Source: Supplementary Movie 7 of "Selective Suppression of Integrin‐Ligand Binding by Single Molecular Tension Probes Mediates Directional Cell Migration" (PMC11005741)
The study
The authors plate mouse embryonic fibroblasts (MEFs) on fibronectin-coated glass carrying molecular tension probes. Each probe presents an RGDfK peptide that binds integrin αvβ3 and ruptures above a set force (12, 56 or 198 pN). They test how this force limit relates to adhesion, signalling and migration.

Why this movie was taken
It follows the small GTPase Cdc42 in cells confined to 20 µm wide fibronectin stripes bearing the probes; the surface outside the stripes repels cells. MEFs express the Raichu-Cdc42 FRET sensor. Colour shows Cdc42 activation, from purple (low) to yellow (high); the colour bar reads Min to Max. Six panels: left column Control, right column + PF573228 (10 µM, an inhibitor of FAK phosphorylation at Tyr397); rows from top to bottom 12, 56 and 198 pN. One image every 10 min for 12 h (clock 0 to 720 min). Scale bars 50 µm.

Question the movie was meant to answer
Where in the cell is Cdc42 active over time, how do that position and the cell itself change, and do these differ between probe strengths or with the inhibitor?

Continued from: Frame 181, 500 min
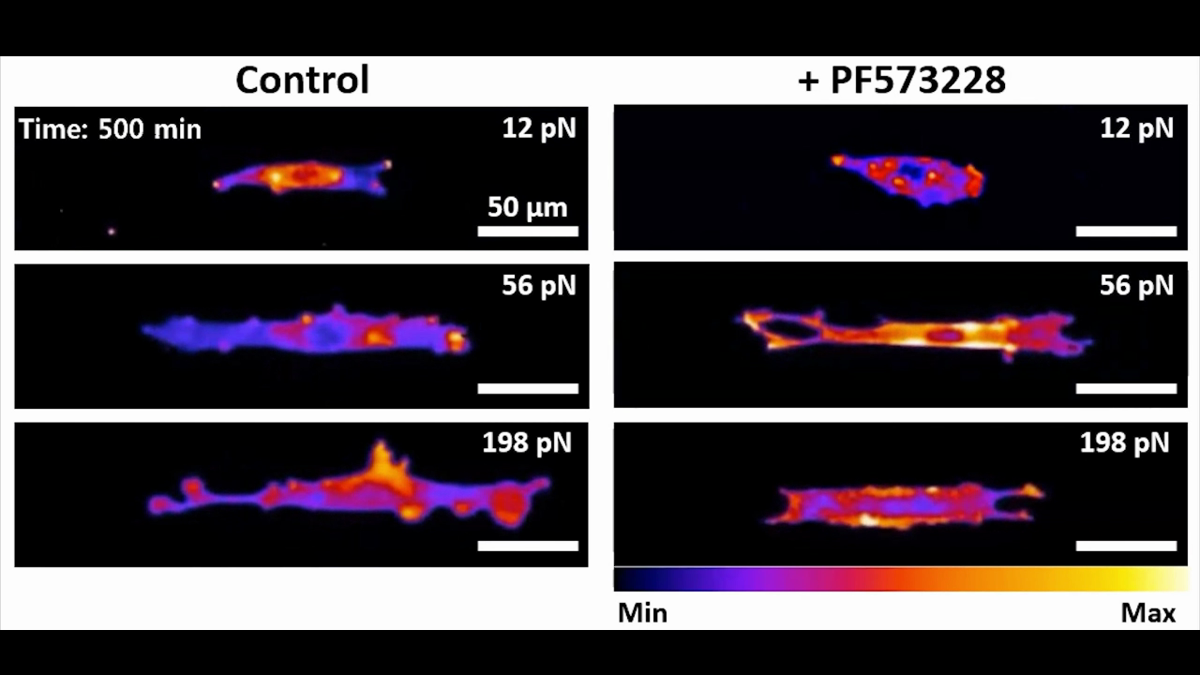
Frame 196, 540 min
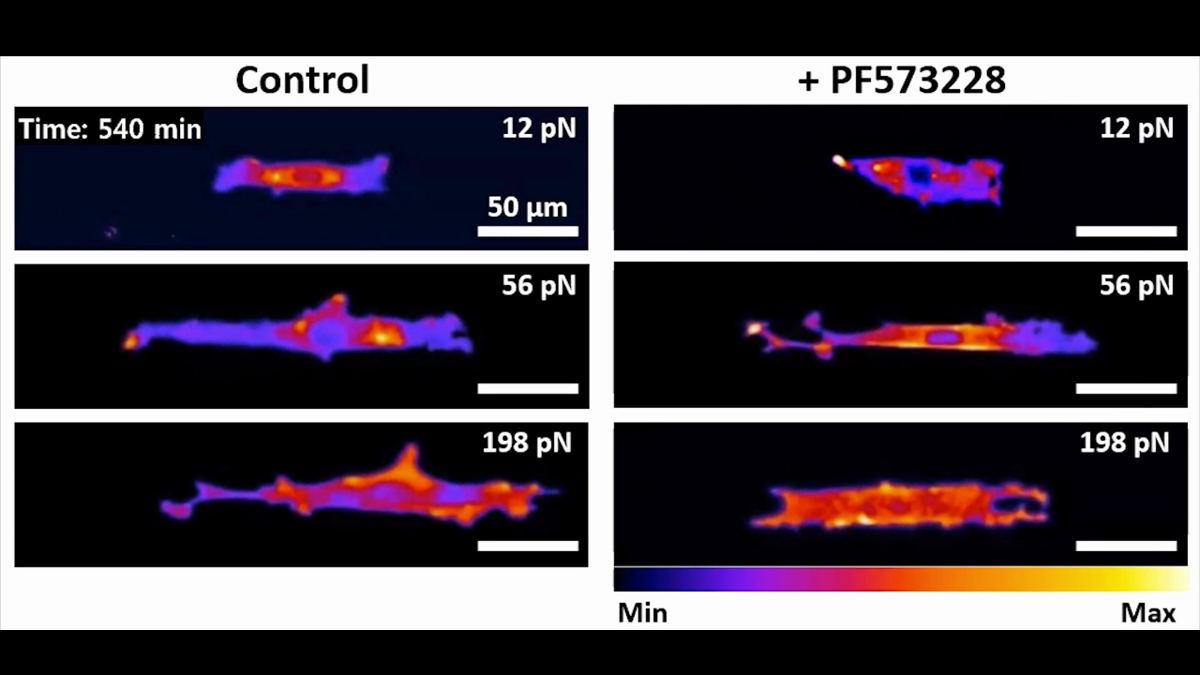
The 56 pN control cell switches its active tip again, and this time activation accompanies extension. The tip lit at 500 min fades by 540 min, while the opposite tip, behind the nucleus, first retracts slightly, then activates as it extends about 14 µm between 520 and 540 min. The nucleus and its stronger perinuclear activity do not reverse, so the body's direction does not follow these tip switches.

The 198 pN control cell keeps its active side spike, now one tapered process. Its narrow end retracts, then partly re-extends; the opposite end goes quiet at 520 min and reactivates along ragged edges. The 12 pN control cell broadens its ends at constant length, its activity still central.

With FAK inhibited, the 12 pN cell activates its blunt edge by 520 min, which then advances about 6-8 µm as activity fades, and its nucleus moves about 3 µm the same way, so activation can precede protrusion here too. The 56 pN cell's loop opens, probably by branch retraction, as body activity falls. In the 198 pN cell, activity spreads from the sides throughout, leaving no front.

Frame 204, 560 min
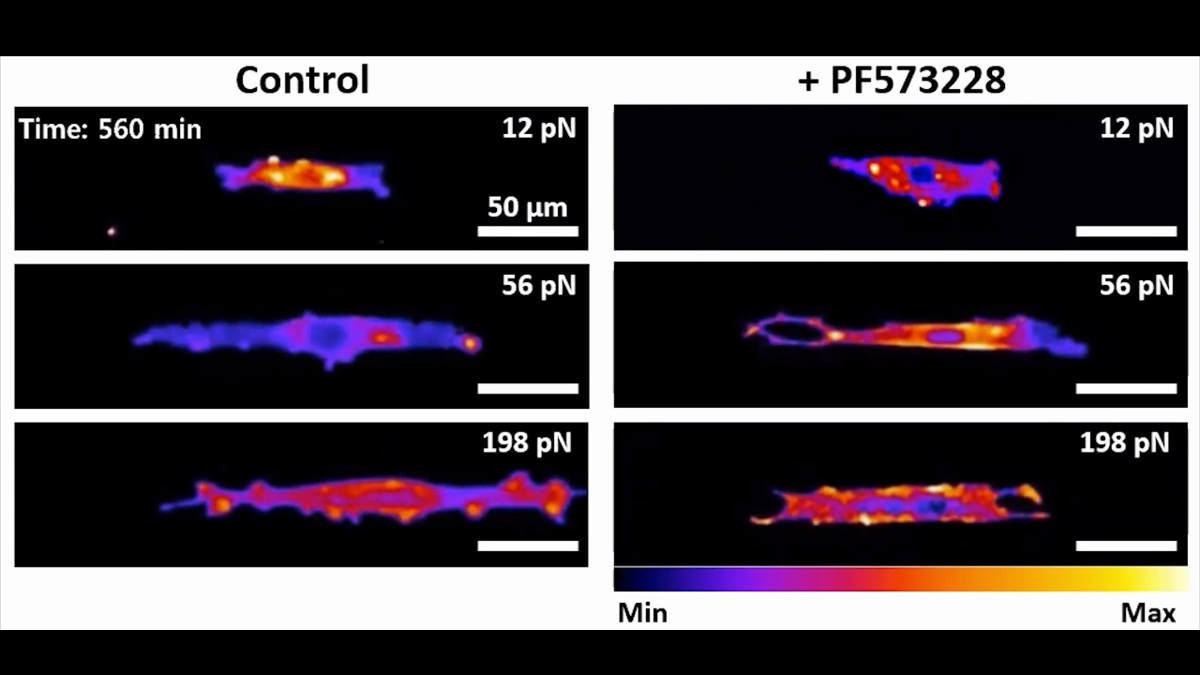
The 198 pN control cell shows that active Cdc42 goes with extension along the stripe but not with a stable process beside it. Its active side spike is gone within 20 min, leaving short buds, while the broad end that had reactivated at 540 min advances by at least 12 µm along the stripe to the edge of view. Stripe ligand probably anchors the end, whereas the spike lacked support. Its opposite stalk also thickens.

The 56 pN control cell switches tips again: the end active at 540 min goes quiet and retracts about 5 µm, while the other concentrates activity in a spot and gains about 4 µm. This tip lies ahead of the nucleus, on the side of the surviving, now weaker, perinuclear activity. The 12 pN control cell intensifies its central activity without lengthening.

With FAK inhibited, the 56 pN cell's branches close the loop again while its far end shortens slightly. The 198 pN cell's interior activity falls, leaving active sides and corners around concave ends, probably contractile arcs between adhesions. The 12 pN cell's tip hotspot fades with little extension.

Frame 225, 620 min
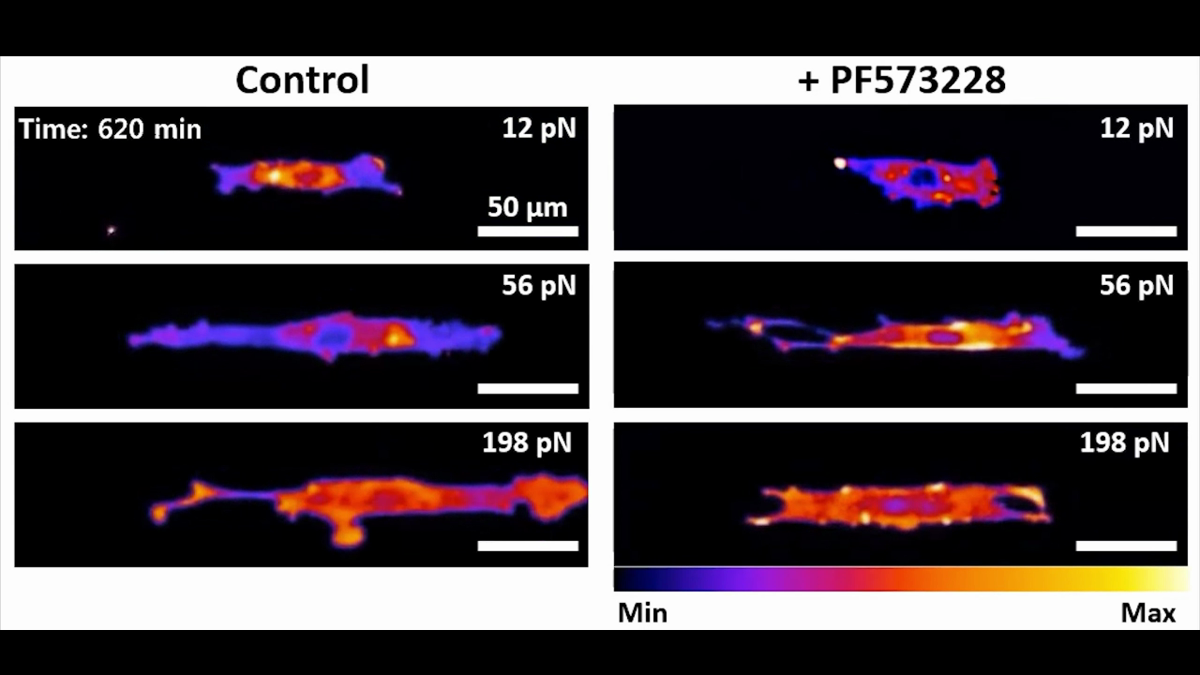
The 56 pN control cell extends the end that had activated Cdc42 by 560 min, so here activation comes before growth. The tip spot is gone by 580 min, but that end then advances about 10 µm with low activity, against about 2-3 µm at the other, which shortened and re-extended meanwhile. Perinuclear activity strengthens on the advancing side and the nucleus edges about 3 µm the same way, so front, internal pool and body briefly agree.

The 198 pN control cell pulls back from the edge of view by 600 min, then re-extends by 620 min. Active side buds come and go, and one lobe ends up necked. Its activity rises throughout, leaving no front in the Cdc42 signal; an intensity change could contribute. The 12 pN control cell lengthens by about 9 µm, its activity still central.

With FAK inhibited, the 56 pN cell extends a thin, low-activity process about 19 µm beyond its loop. The loop breaks into fragments and re-forms, so its earlier opening may have been branch thinning rather than retraction. The 12 pN cell activates its narrow tip without extending. Activity rises throughout the 198 pN cell at nearly constant length.

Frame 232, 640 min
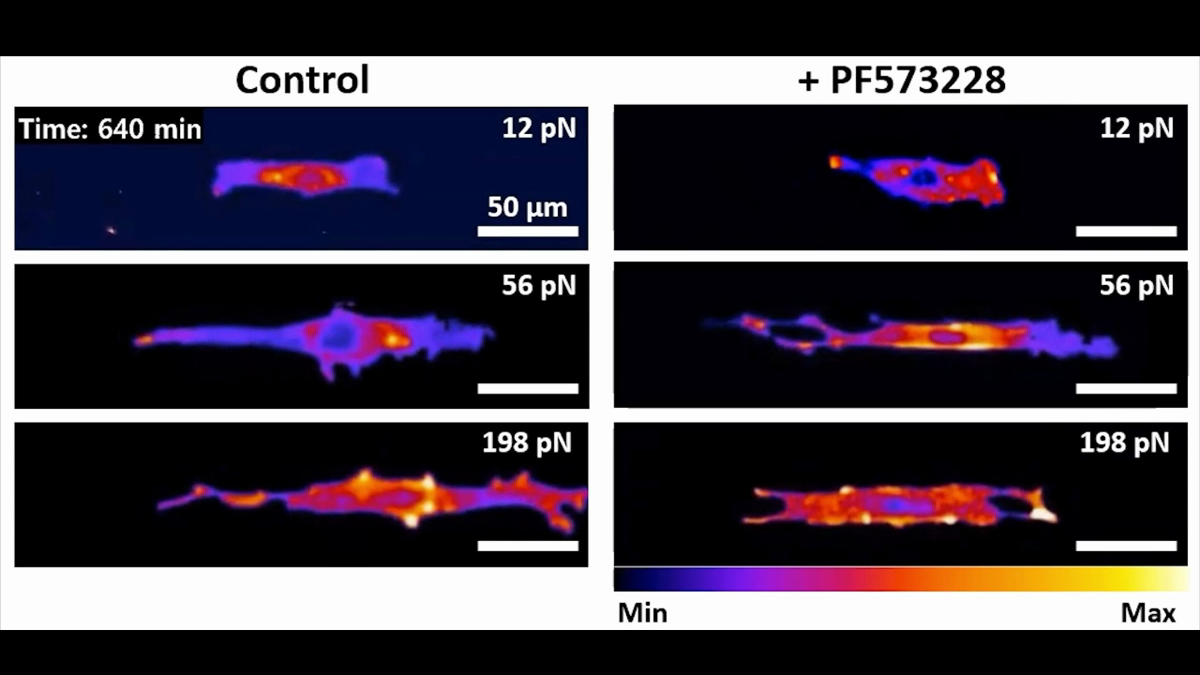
The 56 pN control cell draws in both ends by about 3-4 µm while its nucleus moves about 3 µm further toward the stronger perinuclear activity. The end behind the nucleus relights at its tip as the process leading to it thins, so tip activation here accompanies shortening of what is becoming a tail. In other fibroblasts Cdc42 also stays active while an edge retracts (PMC4766498), so an active tip need not mark the front. Low-activity spikes grow sideways beside the nucleus, probably without firm anchorage.

The 198 pN control cell loses its necked side lobe within 20 min and gathers Cdc42 activity into spots on both edges of its middle, while its broad end splits into less active branches. The 12 pN control cell keeps its length and central activity; its raised background makes the apparent drop unreliable.

With FAK inhibited, the 56 pN cell advances its far end by about 16 µm as a ragged, low-activity extension, reaching about 206 µm, again without an active tip. The 198 pN cell's interior activity falls while one corner becomes highly active with little extension, and the 12 pN cell's narrow tip dims.

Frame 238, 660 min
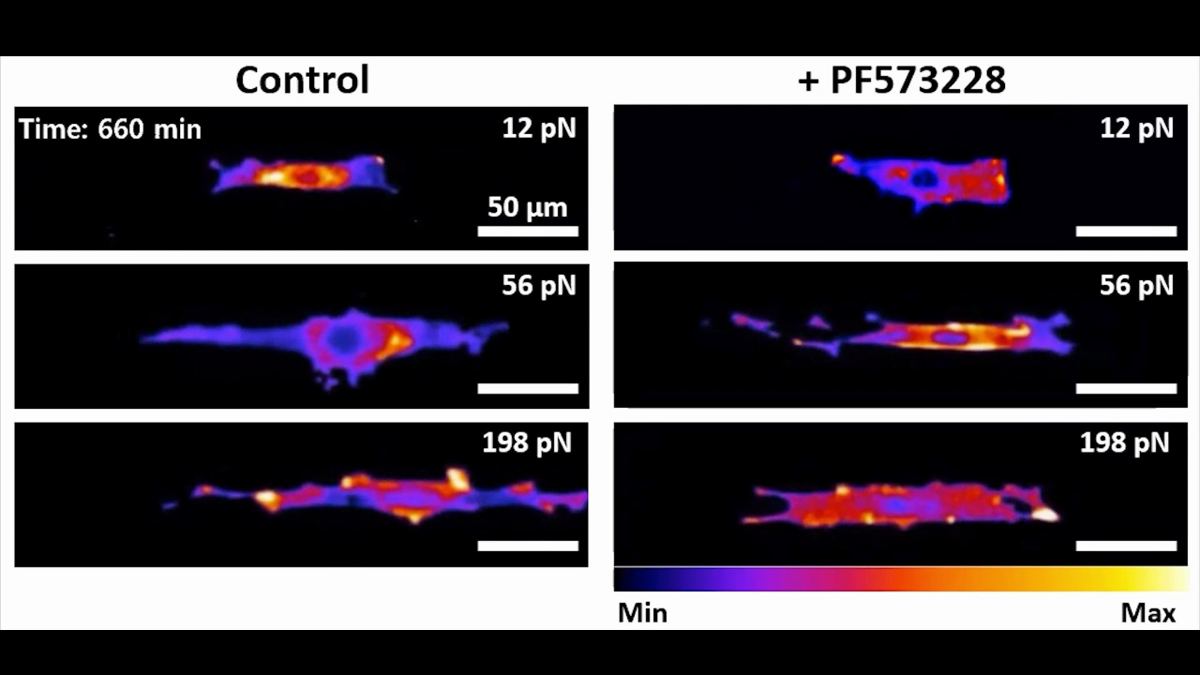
The 56 pN cell with FAK inhibited loses the ragged extension it had just built: that end draws back about 23 µm to a fork, probably because weak adhesions could not hold against contraction. Cdc42 becomes more active at the base of the retracted end, so activation here accompanies withdrawal. Its opposite loop fragments again.

The 56 pN control cell now moves like a cell with a front and a rear: the end ahead of its strong perinuclear activity gains about 8 µm with no active tip, the nucleus follows by about 2 µm, and the tapered opposite end loses its tip activity and retracts about 4-5 µm.

The 198 pN control cell concentrates activity in a growing side bud and where its stalk meets the body, while its interior quiets and its branched end thins. The 12 pN control cell keeps its length and strong central activity as its ends become concave, probably under contraction between anchored corners.

With FAK inhibited, the 198 pN cell keeps its active corner almost in place, and the 12 pN cell barely advances.

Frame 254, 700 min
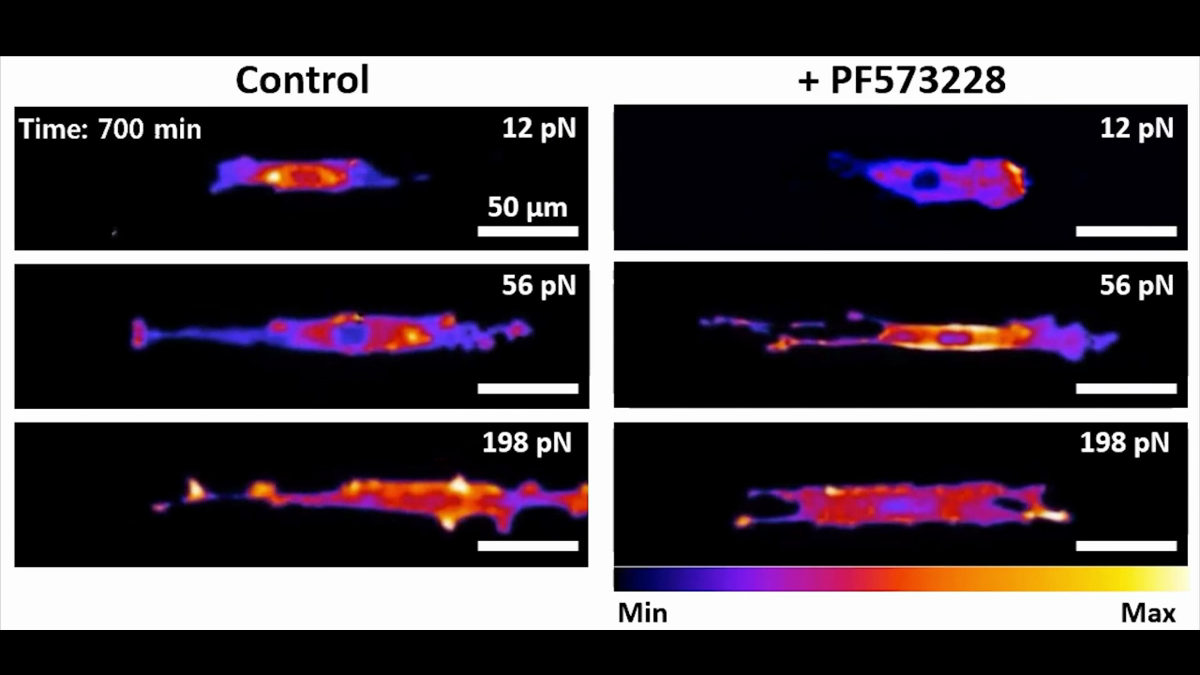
The 12 pN cell with FAK inhibited now shows its clearest activation-then-advance sequence. By 680 min its narrow tip goes quiet as Cdc42 activity gathers in a band at the blunt edge; most of that edge's roughly 10 µm advance follows by 700 min, with the band still in place. Local Cdc42-driven actin assembly can therefore probably proceed without full FAK activity.

The inhibited 56 pN cell regains about 22 µm at the end it had just withdrawn, as a broad, low-activity lobe with activity still at its base, so the retraction was transient. The inhibited 198 pN cell extends active, thin corners about 4-5 µm around concave ends.

The 56 pN control cell advances about 11 µm on its perinuclear-activity side, mostly by 680 min and as broken, mainly low-activity pieces, and its nucleus moves about 4 µm the same way. Its opposite tip activates while gaining about 5 µm, but only at the end of a thin strand, so this rear end has not reversed the body's movement. Its side spikes withdraw.

Activity spreads through the 198 pN control cell's interior by 700 min, although an intensity change could contribute. The 12 pN control cell replaces one concave end with a tapered, low-activity process.

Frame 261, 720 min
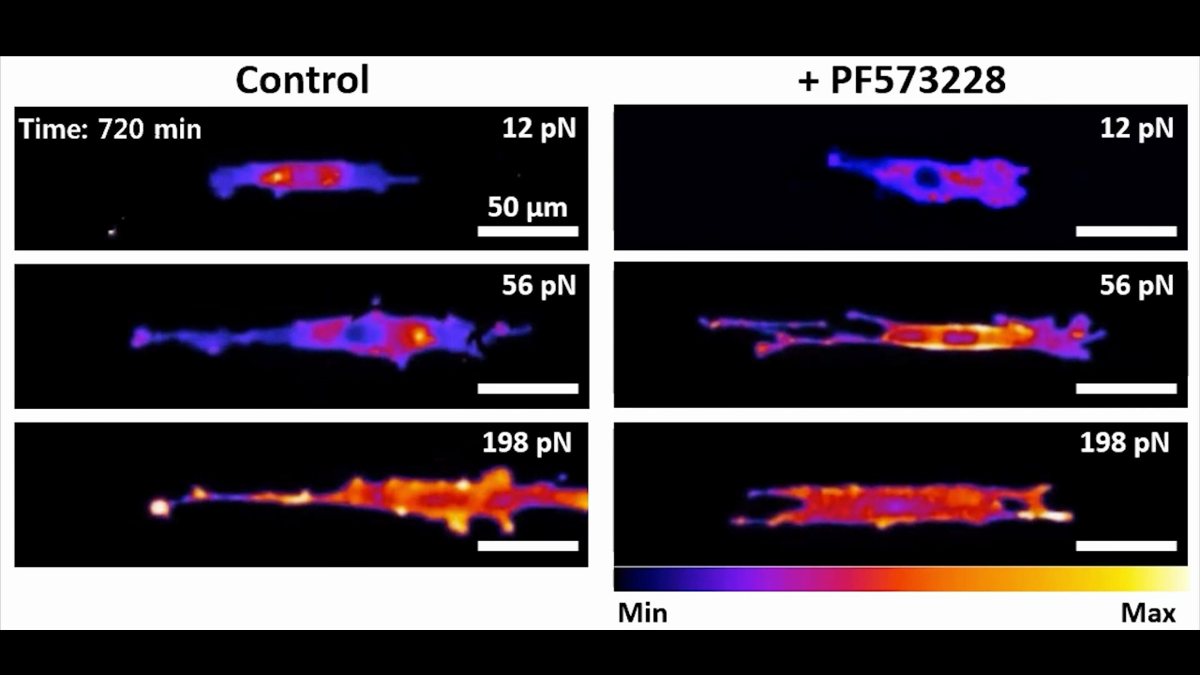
The 12 pN cell with FAK inhibited loses the active band at its blunt edge, and that edge stops advancing and becomes notched. This fits an advance tied to local Cdc42, although the same edge advanced at 520-540 min as its activity fell and the whole cell's signal drops now. The inhibited 56 pN cell draws its broad lobe back about 6 µm into fingers, while the 198 pN cell keeps one active corner in place as its interior activity rises.

The 56 pN control cell loses its tip and edge hotspots but keeps its perinuclear spot, so that pool outlasts the tip signals. The nucleus has moved about 25 µm toward that side since 380 min, trailing a thin tail. In the 198 pN control cell, the narrow tip becomes highly active without lasting advance, and activity rises in its body, whose visible mass has moved at least 45 µm toward its broad end since 200 min. The 12 pN control cell's activity falls to two spots flanking the nucleus.

By 12 h no cell keeps Cdc42 active at one tip, yet the 56 and 198 pN controls have acquired a direction. The inhibited 198 pN cell has stayed centred, and the inhibited 56 pN nucleus has barely moved since 200 min. Control lengths rise with probe strength (roughly 105, 200 and over 215 µm). Inhibited lengths do not (about 100, 200 and 170 µm), but the 198 pN cell reached its stripe late, and each condition has only one cell.

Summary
Fibroblasts load αvβ3 bonds with actomyosin. The probe's rupture force limits the tension each bond can carry, and FAK and Cdc42 are known to link adhesion to protrusion. All six cells elongated along their stripes, from different stages of spreading. The inhibited 198 pN cell moved about 20 µm sideways before elongating, so it probably landed beside its stripe.

The 56 pN control cell activated Cdc42 at one tip, reversed by 160 min, and held both tips at 280 min. A faint patch beside the nucleus appeared by 280 min and became strong by 400 min; the nucleus then moved about 25 µm toward it by 720 min, trailing a thin tail, despite brief flashes at both tips. The 198 pN control cell formed a broad active fan by 160 min, made active side processes, and shifted its mass at least 45 µm toward its broad end after 200 min. The 12 pN control cell stayed short and in place, with mostly central activity.

With FAK inhibited, the 56 pN cell extended low-activity ends from an active, nearly stationary body, and the 198 pN cell stayed centred with active sides and corners. The 12 pN cell shifted hotspots between its edges; its blunt edge advanced, behind an active band by 700 min, and its nucleus moved about 15 µm.

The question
The movie answers this partly. Cdc42 activity was central at 12 pN, at alternating tips and then perinuclear at 56 pN (280, 500, 720 min), and along edges or throughout the cell at 198 pN (500, 620 min). Inhibition went with activity along the body or sides at 56 and 198 pN, and at tips or edges at 12 pN (280, 500 min). No cell kept one active tip, but the 56 and 198 pN controls gained a direction that their inhibited counterparts lacked.

Final control lengths rose with probe strength (about 105, 200 and over 215 µm); inhibited lengths did not (about 100, 200 and 170 µm). In the study's brightfield stripe movie, control bodies moved about 80 µm at 12 pN and 200 µm at 198 pN in 12 h, against about 30 µm and almost none with inhibitor. That supports a FAK effect on body movement and shows that this stationary 12 pN control is not typical of every cell. With one cell per condition, unequal starts and possible intensity changes, force and FAK effects remain suggestive.

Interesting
1. The 56 pN control cell's perinuclear pool stayed ahead of the nucleus as the nucleus moved (400-720 min), while tip signals came and went at both ends. It may be Golgi-associated Cdc42 (PMC5575334); in RPE1 cells local Cdc42 activation turns the nucleus-Golgi axis toward it, although the axis does not predict direction (PMC8963884). I am confident of the position and movement, unsure of the source: cell thickness could contribute. Test with a Golgi marker, a Cdc42-dead sensor and Golgi disruption.

2. The inhibited 56 pN cell repeatedly extended without tip Cdc42 activity, and the 56 pN control cell sometimes did too. Rac or an existing actin network may sustain elongation. I am confident of the mismatch, less so of the cause: the clock advances in 20 min steps, whereas edge Cdc42 activity in fibroblasts fluctuates within a minute (PMC4766498). Test with faster imaging of Rac and Cdc42 sensors, and with Rac or Cdc42 inhibition.

3. The 198 pN control cell made active side spikes that soon vanished, whereas its active broad end advanced along the stripe (540-560 min) and, despite a pull-back at 600 min, returned. Active Cdc42 may need anchorage to give net extension. I am moderately sure. Test by photoactivating Cdc42 over and beside ligand while imaging paxillin.

